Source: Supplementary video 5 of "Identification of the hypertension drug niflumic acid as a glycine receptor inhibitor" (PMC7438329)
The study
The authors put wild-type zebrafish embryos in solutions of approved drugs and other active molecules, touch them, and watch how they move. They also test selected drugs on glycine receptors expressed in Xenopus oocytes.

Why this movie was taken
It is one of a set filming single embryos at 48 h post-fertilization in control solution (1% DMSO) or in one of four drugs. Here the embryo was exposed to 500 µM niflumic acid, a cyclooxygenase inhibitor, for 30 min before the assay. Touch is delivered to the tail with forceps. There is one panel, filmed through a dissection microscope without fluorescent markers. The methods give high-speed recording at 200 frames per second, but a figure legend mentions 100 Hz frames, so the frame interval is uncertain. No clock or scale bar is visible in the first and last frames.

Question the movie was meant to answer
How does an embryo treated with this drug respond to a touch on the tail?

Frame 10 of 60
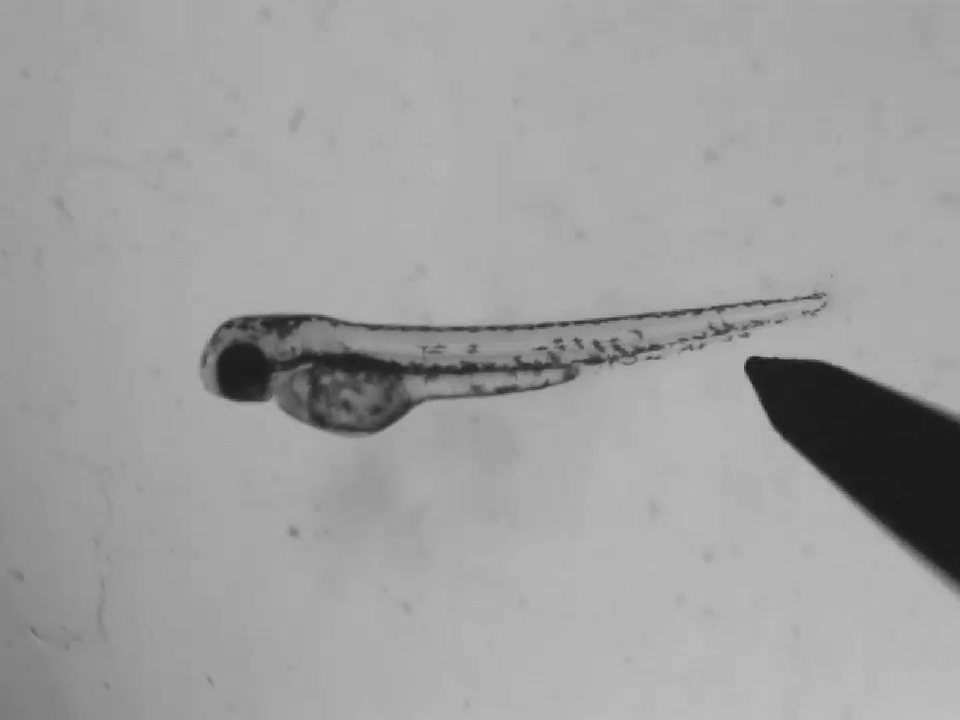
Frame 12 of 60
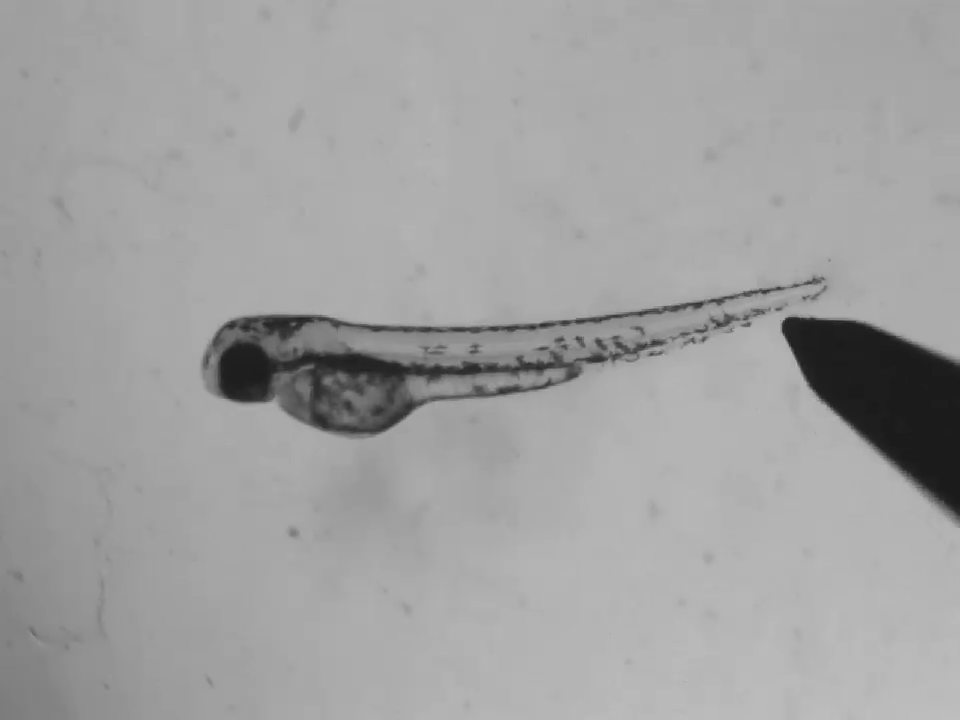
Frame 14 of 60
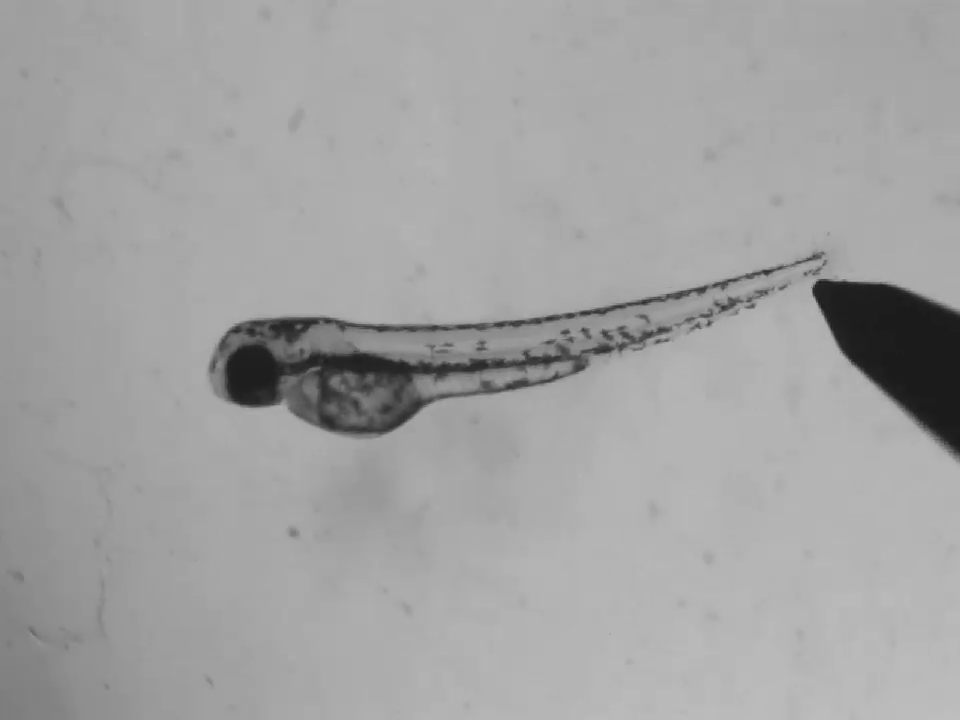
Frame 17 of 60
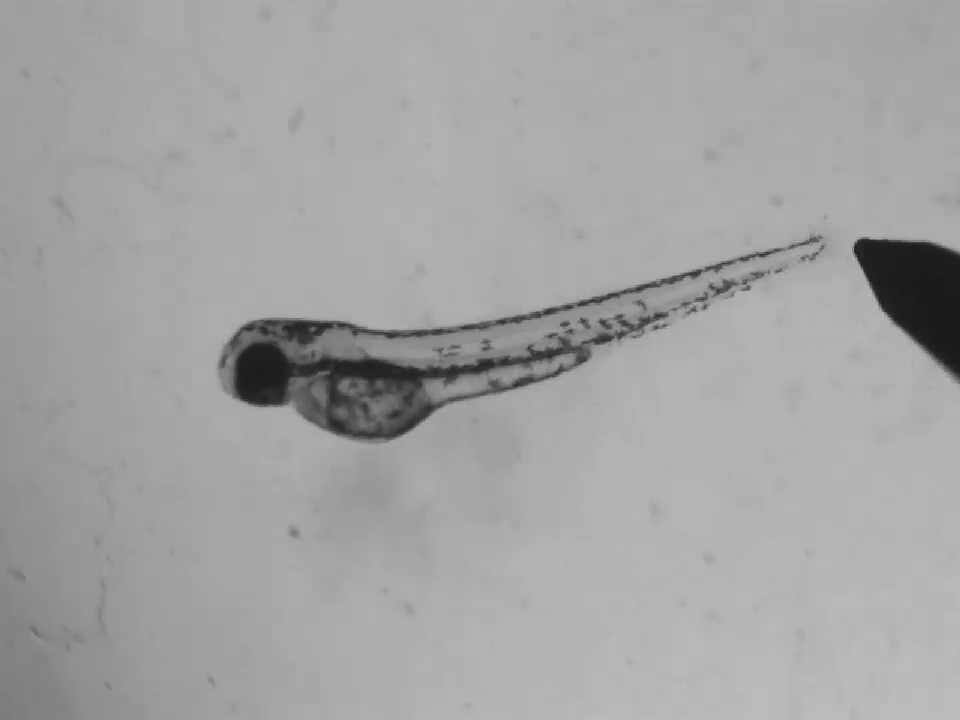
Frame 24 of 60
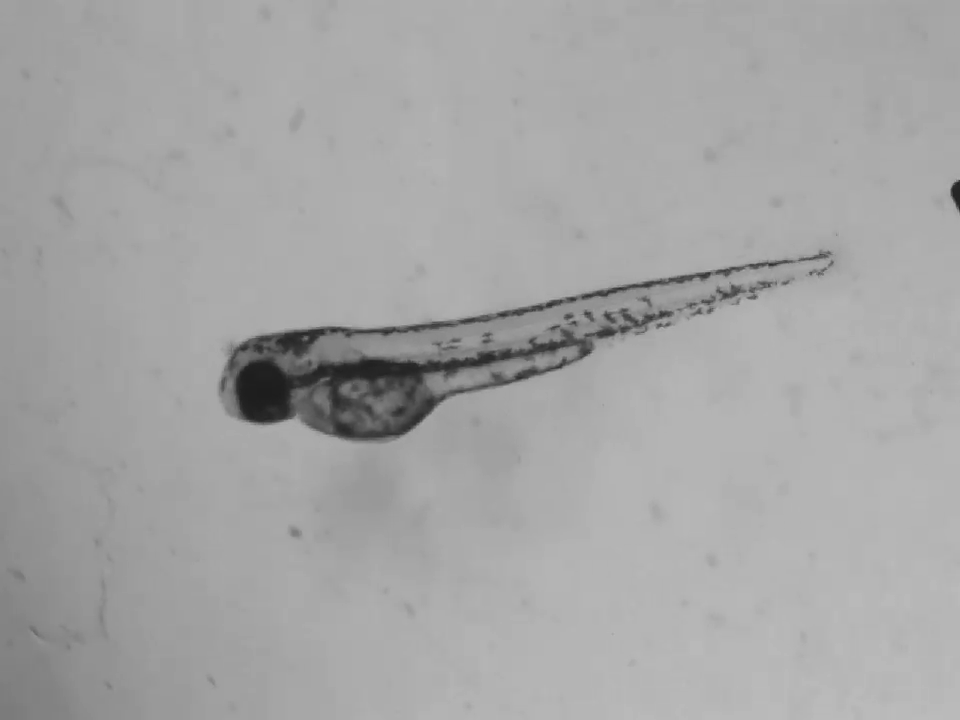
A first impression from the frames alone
A brief, weak axial shortening with dorsal flexion replaces the escape bend. Frames: as the forceps leave the tail tip, head and tail tip draw toward each other, the flank melanophores crowd together and the back hollows behind the head. Earlier measurements put the whole body about two and a half percent below resting length at frame 18, mostly recovered by frame 22. No C-bend or swimming follows. Established: loss of glycinergic crossed inhibition in zebrafish gives bilateral contraction on touch, and niflumic acid can block glycine receptors. Inference: this is a weak, non-sustained form of that response, with timely sensory transmission. A bend toward or away from the camera would also foreshorten the body, and the effect is small enough for projection to matter.

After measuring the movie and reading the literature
Drugged fish embryo shortens weakly when touched
After a tail touch, the one embryo filmed in niflumic acid briefly shortens its mid-trunk by about four percent in side view instead of darting away; the authors already report this as body shrinkage, though here it is about three times weaker and much briefer than in the single embryos filmed in their other three drugs.

The tests that would settle this, a view from above, recordings from left and right nerve roots, or a paralysed embryo given the same push, cannot be made from these files. What follows is one embryo and one touch.

A control embryo bends sharply and swims off within a few frames of its tail being moved. The niflumic acid embryo does not. I tracked 57 points on its body. From frame 11 to 15 the tail is lifted by up to 48 px, yet body length stays within 0.3%. Then the trunk shortens abruptly: at frame 17 the mid-trunk is 4.05% shorter (95% interval 3.6 to 4.6) and the flank path 2.0% shorter, with partial recovery by frame 22. The hollow back is real: the mid-trunk angle rises by about 11 degrees at frame 18. The first reader's observation is confirmed.

The main worry was projection, and it is only partly answered. Mid-trunk depth rises from 75.6 to 78.5 px as length falls, which tilting alone would not produce. But the affine thickening is clear only at frame 18, not at 17; anterior depth falls; posterior depth rises without shortening; and some of the mid-trunk rise persists. The same measurement does find the obvious cases: 3 of 3 embryos in strychnine, nifedipine or picrotoxin shorten by 13 to 14% and deepen by about as much.

What differs is strength. The niflumic acid response is about 0.3 of the others and near maximum for two frames, where they hold for about ten to forty. Onset after first tail movement is similar, 4-6 against 5-6 frames, which fits timely sensory transmission. In frames 38 to 52 the tail foreshortens by 17% with little thickening and its tip blurs, probably a slow sideways bend, so 'no bend follows' holds only for the first twenty frames.

A weak bilateral contraction is my first choice at 0.65. Glycine receptor block as its cause is inference: 500 uM is close to the reported half-blocking doses, but other targets and weakened muscle remain open.

The paper reports the event as body shrinkage with a zigzag notochord and calls the four drugs' responses indistinguishable from mutants (Fig. 1e). Its first screen scored niflumic acid as 'weird contraction'. I could not see a zigzag notochord here at this resolution. The phenomenon is therefore published. What is left, that this example is weaker and briefer than its three neighbours, is measured but rests on one animal per drug.

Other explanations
1. Foreshortening by a bend or tilt out of plane (0.20). For: mixed depth evidence, slight roll, and a later event that looks like this. Against: mid-trunk depth rises at 17-18 and stays sharp; about 16 deg of mid-trunk tilt would be needed with little posterior shortening.
2. Mainly dorsal flexion rather than compression (0.10). For: head and trunk flex dorsally; anterior depth changes. Against: the ventral stripe also shortened, +1.4% at 15 to -1.7% at 17; pure dorsal flexion should stretch it.
3. Passive push or water-coupled recoil (0.05). Against: 48 px of lift with -0.3% length change; shortening starts as the gap opens. For: the whole animal moves right at the time, and no paralysed control exists.
4. Given a real contraction, other drug targets or weakened muscle instead of glycine block: not testable here, no probability given.

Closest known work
PMC7438329 (source, opened): same embryo and event, reported as shrinkage, unquantified. This is the nearest; what is left is only the size and time course of one example.
PMC4925712 (review, opened at passages): bandoneon (glrbb) mutants contract both sides and shorten on touch; genetic cause, no graded weak form in the passages read.
PMC6497278 (opened at passages): glra1 'hitch' mutants at 7 dpf bend once, jerk and pause, unlike bilateral contraction; the authors note that complete and partial glrbb loss differ. So graded outcomes are already discussed.
PMC11282723 (opened at passages): gephyrinb mutants with reduced GlyRs keep a touch response.
PMC5432571, PMC6243080 (search openings only, not opened): niflumic acid blocks GlyRs in cells and motoneurons.

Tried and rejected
Outline segmentation for body area and length: yolk shadow and forceps merged with the fish. Dorsal-stripe points left out of the strain fit (poor localisation along the stripe). Control tracking beyond frame 10: residual above 4 px. First point sets in the other movies picked debris, one rerun crashed, redone in a check. Tail depth measurement failed and posterior depth baseline was contaminated by the forceps. Yolk-edge and head-point distances drifted with roll and are not used as evidence.

